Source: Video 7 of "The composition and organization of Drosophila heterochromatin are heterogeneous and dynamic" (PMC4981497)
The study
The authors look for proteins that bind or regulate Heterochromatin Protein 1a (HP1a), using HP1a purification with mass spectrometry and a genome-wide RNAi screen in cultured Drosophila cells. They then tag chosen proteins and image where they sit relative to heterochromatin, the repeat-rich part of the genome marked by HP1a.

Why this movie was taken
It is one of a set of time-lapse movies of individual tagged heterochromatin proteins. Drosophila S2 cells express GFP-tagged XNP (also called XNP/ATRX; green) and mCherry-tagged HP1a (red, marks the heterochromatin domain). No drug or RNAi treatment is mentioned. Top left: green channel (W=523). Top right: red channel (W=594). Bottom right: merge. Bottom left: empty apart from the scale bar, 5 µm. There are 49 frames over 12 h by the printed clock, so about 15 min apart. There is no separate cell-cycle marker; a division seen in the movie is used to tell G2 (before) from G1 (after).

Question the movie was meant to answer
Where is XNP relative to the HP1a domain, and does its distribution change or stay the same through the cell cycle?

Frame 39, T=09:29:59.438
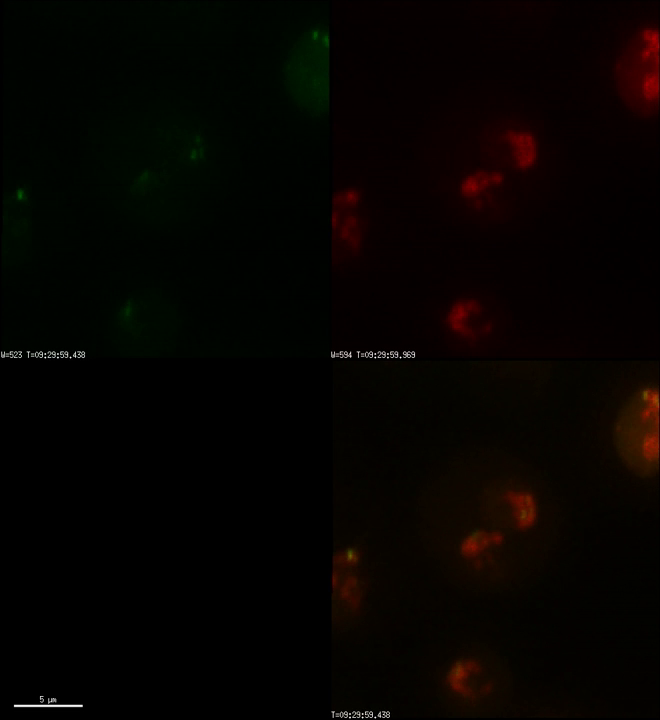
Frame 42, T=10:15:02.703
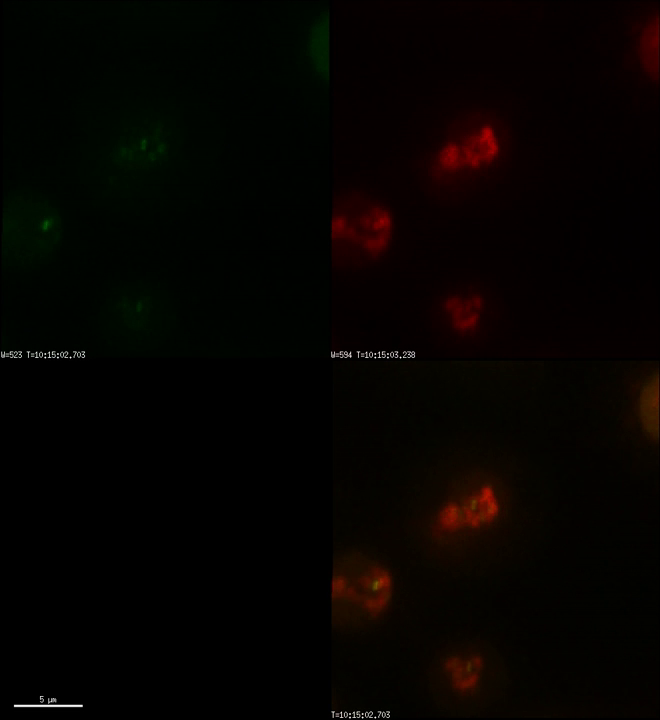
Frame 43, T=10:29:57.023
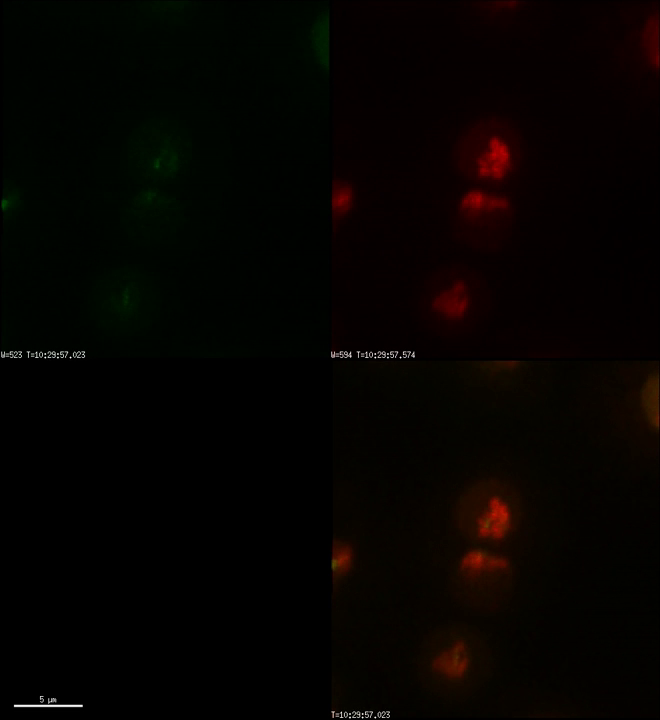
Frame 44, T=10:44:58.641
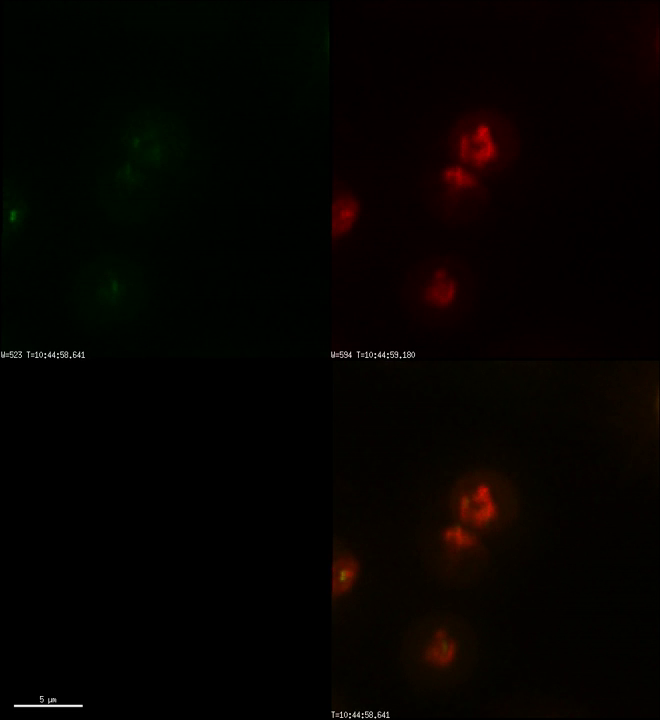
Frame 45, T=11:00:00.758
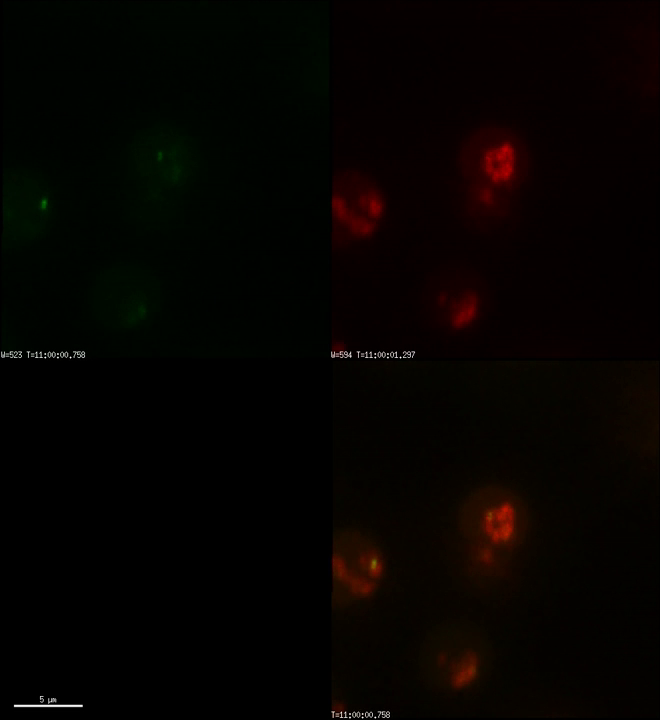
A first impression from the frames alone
Cytokinesis appears to fail: one lobe loses its chromosomes and two nuclei form side by side. The chromosome sets are about 12 µm apart in a two-lobed cell at 8 h 30 min. Fifteen minutes later they are only about 6 µm apart and a dim, chromosome-free lobe remains. A single round diffuse pool then surrounds both sets, and two nuclei form pressed together. This fits furrow regression and a binucleate cell. It may offer a route to polyploidy in this line, or a consequence of overexpression or light exposure, but no cause is shown.

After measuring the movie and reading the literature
A dividing fly cell probably fails to split
One cultured fly cell pulls its chromosomes apart and begins to pinch, then appears to round up again as a single cell with two touching nuclei; this is a known fault in such cells, but the paper's figure shows this cell as dividing into two daughters.

The test that would settle this, a membrane or midbody marker, is missing from the movie. What follows is one cell.

A Drosophila S2 cell enters mitosis at about 8 h, separates its chromosomes and begins to pinch. At 8 h 30 it is two-lobed, with HP1a-marked chromosome sets 12.7 µm apart. One frame later they are 5.6 µm apart, the upper set sits at the neck, and the upper lobe is empty in both channels. By 9 h both sets lie in the lower lobe, and by 9 h 15 no separate lobe remains. The diffuse pool is then one convex outline of 94 µm², against 99 µm² at metaphase. Two nuclei form 3 to 5 µm apart and overlap in the view by the end; most of their HP1a signal stays, so neither seems to have left.

Five divisions in the paper's other movies serve as controls. All five give two separate nuclei, none closer than 6.6 µm in the frames measured, and the pool splits in the three tested. This cell alone stays below 6 µm after anaphase.

Some measurements count against failure. Chromosome sets also drift inward in normal divisions. The FK506-bp1 cell briefly shows a joined, fairly convex outline before it splits. The outline here shrinks to 74-85 µm², which two overlapping daughters could give, and close nuclei blur together. The case rests mainly on the empty lobe being drawn back, both sets lying on one side of the neck, and three hours without re-separation. I put furrow regression with a binucleate outcome at 80%, and overlapping daughters at 16%.

The event is a known kind. On Con A, 68% of S2 cells regress their furrows about 39 min after ingression starts (PMC6398982); Kc cells average about 1% binucleate (PMC528723). No cause was tested. The passages I read do not state the imaging surface, and one failure in one XNP movie against none in five others cannot implicate XNP.

What is left as new concerns the source figure. Figure 7-figure supplement 6A appears to show this same cell, draws a dumbbell at 8 h 30, speaks of two daughter cells, and labels later panels G1. It omits 8 h 45 to 9 h 15, when the lobe empties. The two "daughters" are probably two nuclei in one cell. That need not change where XNP sits relative to HP1a, since both sets carry XNP foci afterwards.

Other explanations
1. Two daughters pressed together or overlapping in depth: about 16%. For: inward drift of the sets is normal here (FK506-bp1 15.2 to 9.5 µm, Odj 15.2 to 7.1 µm); the pool area at f39-41 (74-85 µm²) would fit two overlapping daughters; the nuclei overlap in view at f45-49. Against: both sets lie on one side of the neck at f37, the nucleus-free lobe is drawn in, the outline is nearly circular at f39, and no control (0 of 5) stays this close.
2. The empty lobe is another cell or a detached cell fragment: about 3%. Against: it lies where the upper set's cytoplasm was one frame earlier, has a similar dim level in both channels, and is gone as a separate body at f38.
3. Splice or stage jump: about 1%. Against: frames are unique and neighbours continuous.
4. Cause, if real: sporadic failure or surface/light stress seems more likely than an effect of GFP-XNP, but n = 1 and none was tested.

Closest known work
PMC6398982 (opened, passages; S2 cells on Con A): 97% of dividing cells begin to furrow, then 68% regress 39.4 ± 7.6 min after ingression starts (n = 28); its Video 1 shows one. Same: S2 cells, normal early furrow, late regression, similar timing (here within about 45 min of f35). Different: tubulin marker and a stated Con A surface. What is left as new: only that the published XNP example cell probably did this.
PMC528723 (opened, passages; Kc167 cells): average binucleate level about 1%.
PMC6003134 (opened, passages; S2 electron microscopy): bulges are frequent at equator and poles in early/mid telophase, so an odd lobe alone is not abnormal.
PMC11090133 (not opened; search abstract): human hepatocytes become binucleate by late regression.
One search on XNP/ATRX with cytokinesis or binucleation gave no XNP result.

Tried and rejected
Inward movement of the sets as proof of failure: rejected, at least 2 of 5 normal divisions show it clearly. Pool area as proof of one cell: rejected, since overlapping daughters could match f39-41. Outlines after f42: unreliable, nuclear glow dominates and neighbours join the mask at f42, f46, f49. Low-threshold solidity in Odj: unusable, a bright neighbour joins the mask. Fusion of the nuclei at f46-49: outline 20-25 µm² against 28 µm² for both at f43 also fits overlap in projection, so it cannot be told. Pool test in HP2 and ADD1-PB: not run.

